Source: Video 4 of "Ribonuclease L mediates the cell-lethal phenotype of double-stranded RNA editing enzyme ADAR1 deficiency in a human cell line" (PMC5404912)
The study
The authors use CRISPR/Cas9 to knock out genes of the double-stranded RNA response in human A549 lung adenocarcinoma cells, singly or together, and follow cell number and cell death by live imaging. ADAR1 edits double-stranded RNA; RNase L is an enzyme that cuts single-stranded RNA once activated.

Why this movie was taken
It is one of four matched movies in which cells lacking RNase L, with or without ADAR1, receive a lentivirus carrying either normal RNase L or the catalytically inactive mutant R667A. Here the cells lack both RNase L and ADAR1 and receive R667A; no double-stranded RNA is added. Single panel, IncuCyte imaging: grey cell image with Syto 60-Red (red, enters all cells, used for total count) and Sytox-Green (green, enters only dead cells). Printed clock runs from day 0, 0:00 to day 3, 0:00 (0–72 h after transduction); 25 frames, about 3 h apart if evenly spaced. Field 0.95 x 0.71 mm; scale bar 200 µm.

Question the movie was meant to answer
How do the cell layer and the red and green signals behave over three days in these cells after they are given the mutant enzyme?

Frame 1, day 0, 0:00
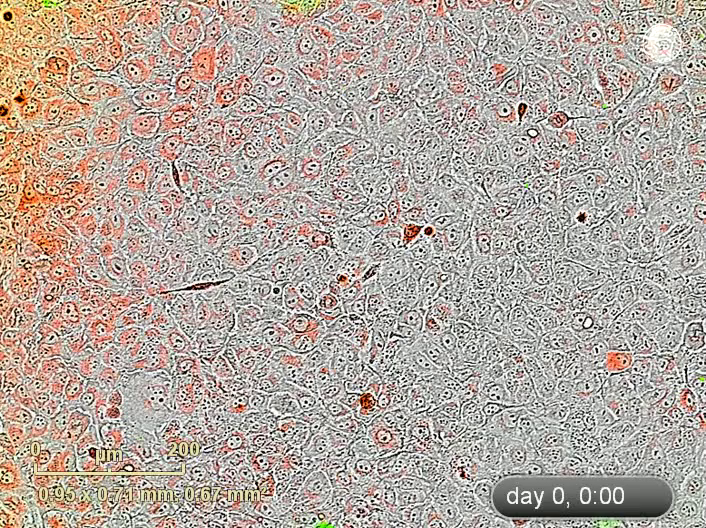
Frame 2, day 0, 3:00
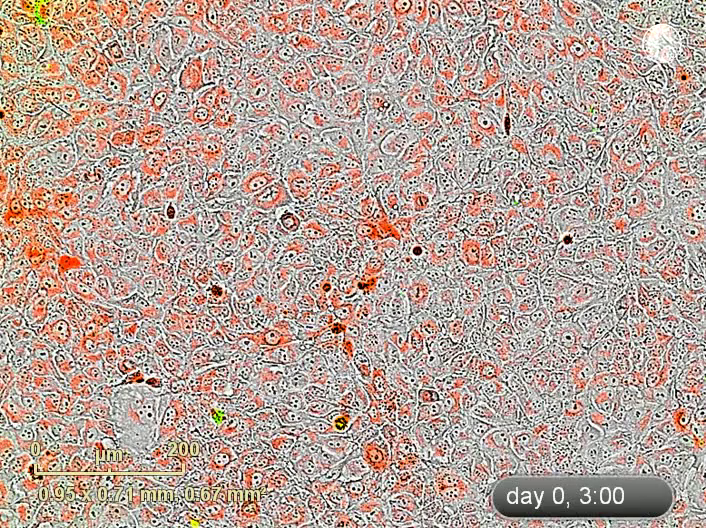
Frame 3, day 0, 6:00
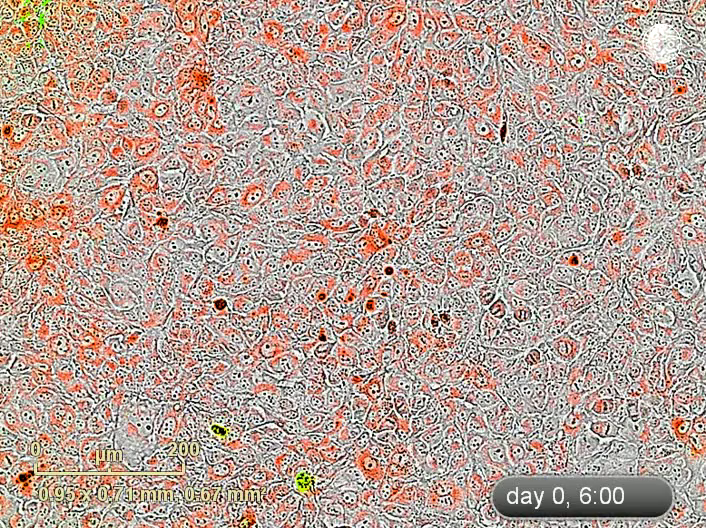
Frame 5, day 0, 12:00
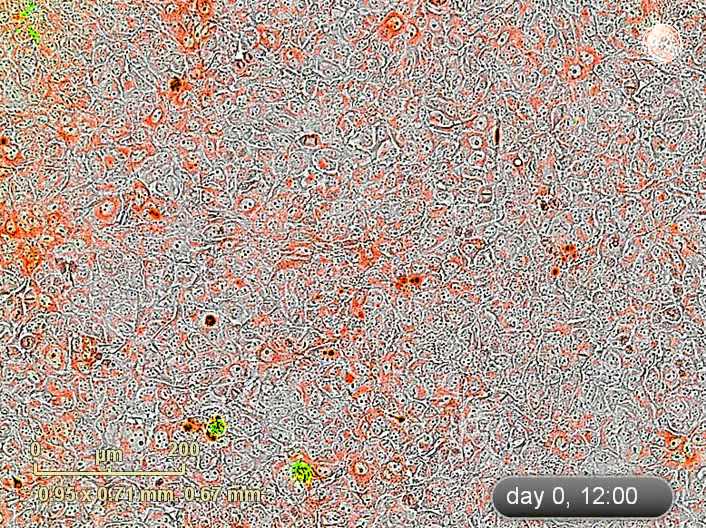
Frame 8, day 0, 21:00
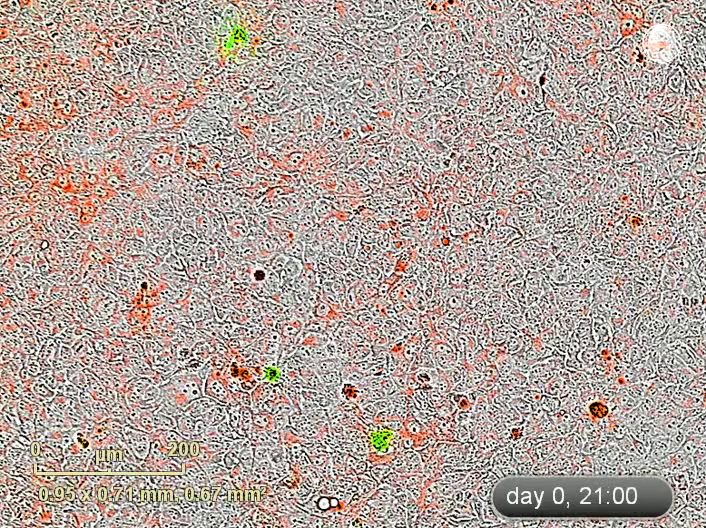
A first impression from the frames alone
A few large cells keep Syto 60 for a day or more while their neighbours become small and pale; one then dies abruptly and leaves a long-lived corpse. Seen in frames: as the sheet crowds and most cytoplasms lose Syto 60, a minority of large, flat cells with clear nuclei and prominent nucleoli stay stained and hold their positions. No division of these cells is seen. One such cell, probably the same through frame 16, is replaced at frame 17 by a large round Sytox-positive body at the same place. That body persists to the end, about a day. Inference: these may be non-dividing, senescent or polyploid A549 cells that keep the dye because they do not share it with daughters. If so, division explains part of the general fade, which the notes could not attribute, and Syto 60 retention marks arrested cells within a knockout population thought to be rescued. Residual double-stranded RNA signalling such as PKR could cause the arrest, but so could clonal or transduction effects. The uneven Syto 60 background on this side is a real confound.

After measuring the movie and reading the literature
Staying red is not shown to mark arrest
In a crowding layer of human lung cancer cells, two followed cells stayed redder than their neighbours for about two and three days without visible division and one died in place, but both lost much of their dye while undivided, so the movie does not show that staying red comes from having stopped dividing.

What the claim most needs could not be tested: following a neighbour through division and comparing its daughters' dye with an undivided cell. At 3-hour spacing in a crowded sheet, daughters cannot be followed, and no arrest, DNA-content or PKR marker was imaged.

The core sighting is real but small. After correcting a stage jump, two red cells were followed, A from about frame 2 or 3 to 16 and B through frame 25, and neither visibly divided. Neighbouring mitotic figures are visible at frames 3 and 5. A looks binucleate. One of the two dies: at frame 17 a round Sytox-positive body takes A's place and remains 24 hours. A's own death is likeliest, though a faint red patch persists beside it. Haze does not explain A's contrast (65 against 25 in its ring). "Large" does not hold in general: B is ordinary in size and the biggest flat cell is nearly unstained.

The proposed cause is not supported. Both undivided red cells lose dye, to 0.54 and 0.67 of their background-subtracted red between frames 5 and 16, while the field's 95th percentile falls to 0.52. A third cell, with no division seen, turns pale. Fading occurs in four of four movies, and division alone should redistribute dye within a full field, not remove it. That last step is inference and assumes a roughly linear display.

Some results go the other way. From frame 8, A fades slightly less than the field (0.83 against 0.73), and B keeps more of its excess than the pale cell by frame 25 (0.41 against 0.15). Automatic tracking found that stably trackable patches start redder (45.9 against 16.8; 6 separate sites) and end redder than start-matched unstable ones. Their proportional fade is nevertheless alike (0.75 against 0.79). Trackable is not the same as undivided, and lost tracks drift off their cells. So redness and staying put may go together; why is open.

Whatever the link, it is not specific to loss of ADAR1: red cells persist, and stable sites are redder, in both testable wells with ADAR1 intact.

My reading, about 60%, is unequal dye content from the start followed by loss shared by undivided cells; retention through non-division has about 20%. The source paper plots only survival for this experiment (Figure 4c); Figures 2 and 3 do not bear on it. Dye retention by non-dividing A549 giant cells is already published with a membrane dye (PMC6199859). Nothing biologically new remains. Raw fluorescence with a nuclear marker would settle it.

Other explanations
(a) Cells stay red because they do not divide: about 20%. FOR: A and B show no division while neighbouring mitotic figures are visible at f3 and f5; stable tracks are redder. AGAINST: A and B fade anyway; C shows no division and is pale; stable and unstable tracks have similar end/start ratios. The deciding test, daughters against undivided cells, could not be run. (b) Arrest caused by ADAR1 loss or residual PKR signalling: about 3%. FOR: nothing beyond non-division. AGAINST: persistence and the redness of stable sites also occur with ADAR1 intact; no marker. (c) Edge haze as main cause: about 7%. It raises absolute red (left band 57.7 v 5.5-7.9 on the right at f1), but A exceeds its ring and column. (d) Other or mixed causes, such as cell thickness or overlay scaling: about 10%. Separate questions: binucleate or polyploid state raising A's starting dye, about 30% as a contributor (fits 1 of 2 red cells, not the giant pale cell); the f17 body being debris that landed on A, about 10% (the red crescent and loss of A's outline argue against, the residual red patch slightly for).

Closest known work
Nearest: PMC6199859 (opened): in A549 cells the membrane dye DiI declines with proliferation and is conserved in non-proliferating staurosporine-induced polyploid giant cells; same line and idea, different dye, drug-induced, and polynucleated giant cells were not seen in untreated cultures. PMC6267670 (opened): slow-cycling breast cancer cells found by DiD retention; same logic, membrane dye. PMC3599614 (opened): SYTO 13 stains cytoplasmic RNA as well as DNA and needed hourly reapplication in neurons; different dye and cells. PMC5923373 (opened): giant or multinucleated cells arise spontaneously in unstressed tumour lines and may stop dividing. PMC6303303 (opened): A549 cells tolerate ADAR1 loss unless given interferon; abstract reports PKR activation after ADAR deletion. PMC5404912 (opened): source. Left as new: only that one well shows two SYTO 60-bright undivided cells, which is not a new biological result.

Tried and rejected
Haze as sole cause: rejected for A. Stage jump creating false identity: corrected. Persistence map as a counter of retaining cells: rejected, since many bright patches are debris or dying cells. Fade by starting intensity: bright positions fall more, 0.56 against 1.3 for the dimmest, confounded by regression to the mean. Automatic tracking of stable against unstable patches: went partly against my reading; stable patches are redder and start-matched differences are +13.6, +13.0 and +14.5 for f9-f16 in the three movies, +15.0, +3.7 (CI includes 0) and +8.3 for f2-f7. Not taken as proof of arrest, because trackable is not the same as undivided, tracks overlap, and lost tracks drift. My earlier wording that red does not go with non-division at all was narrowed for this reason.

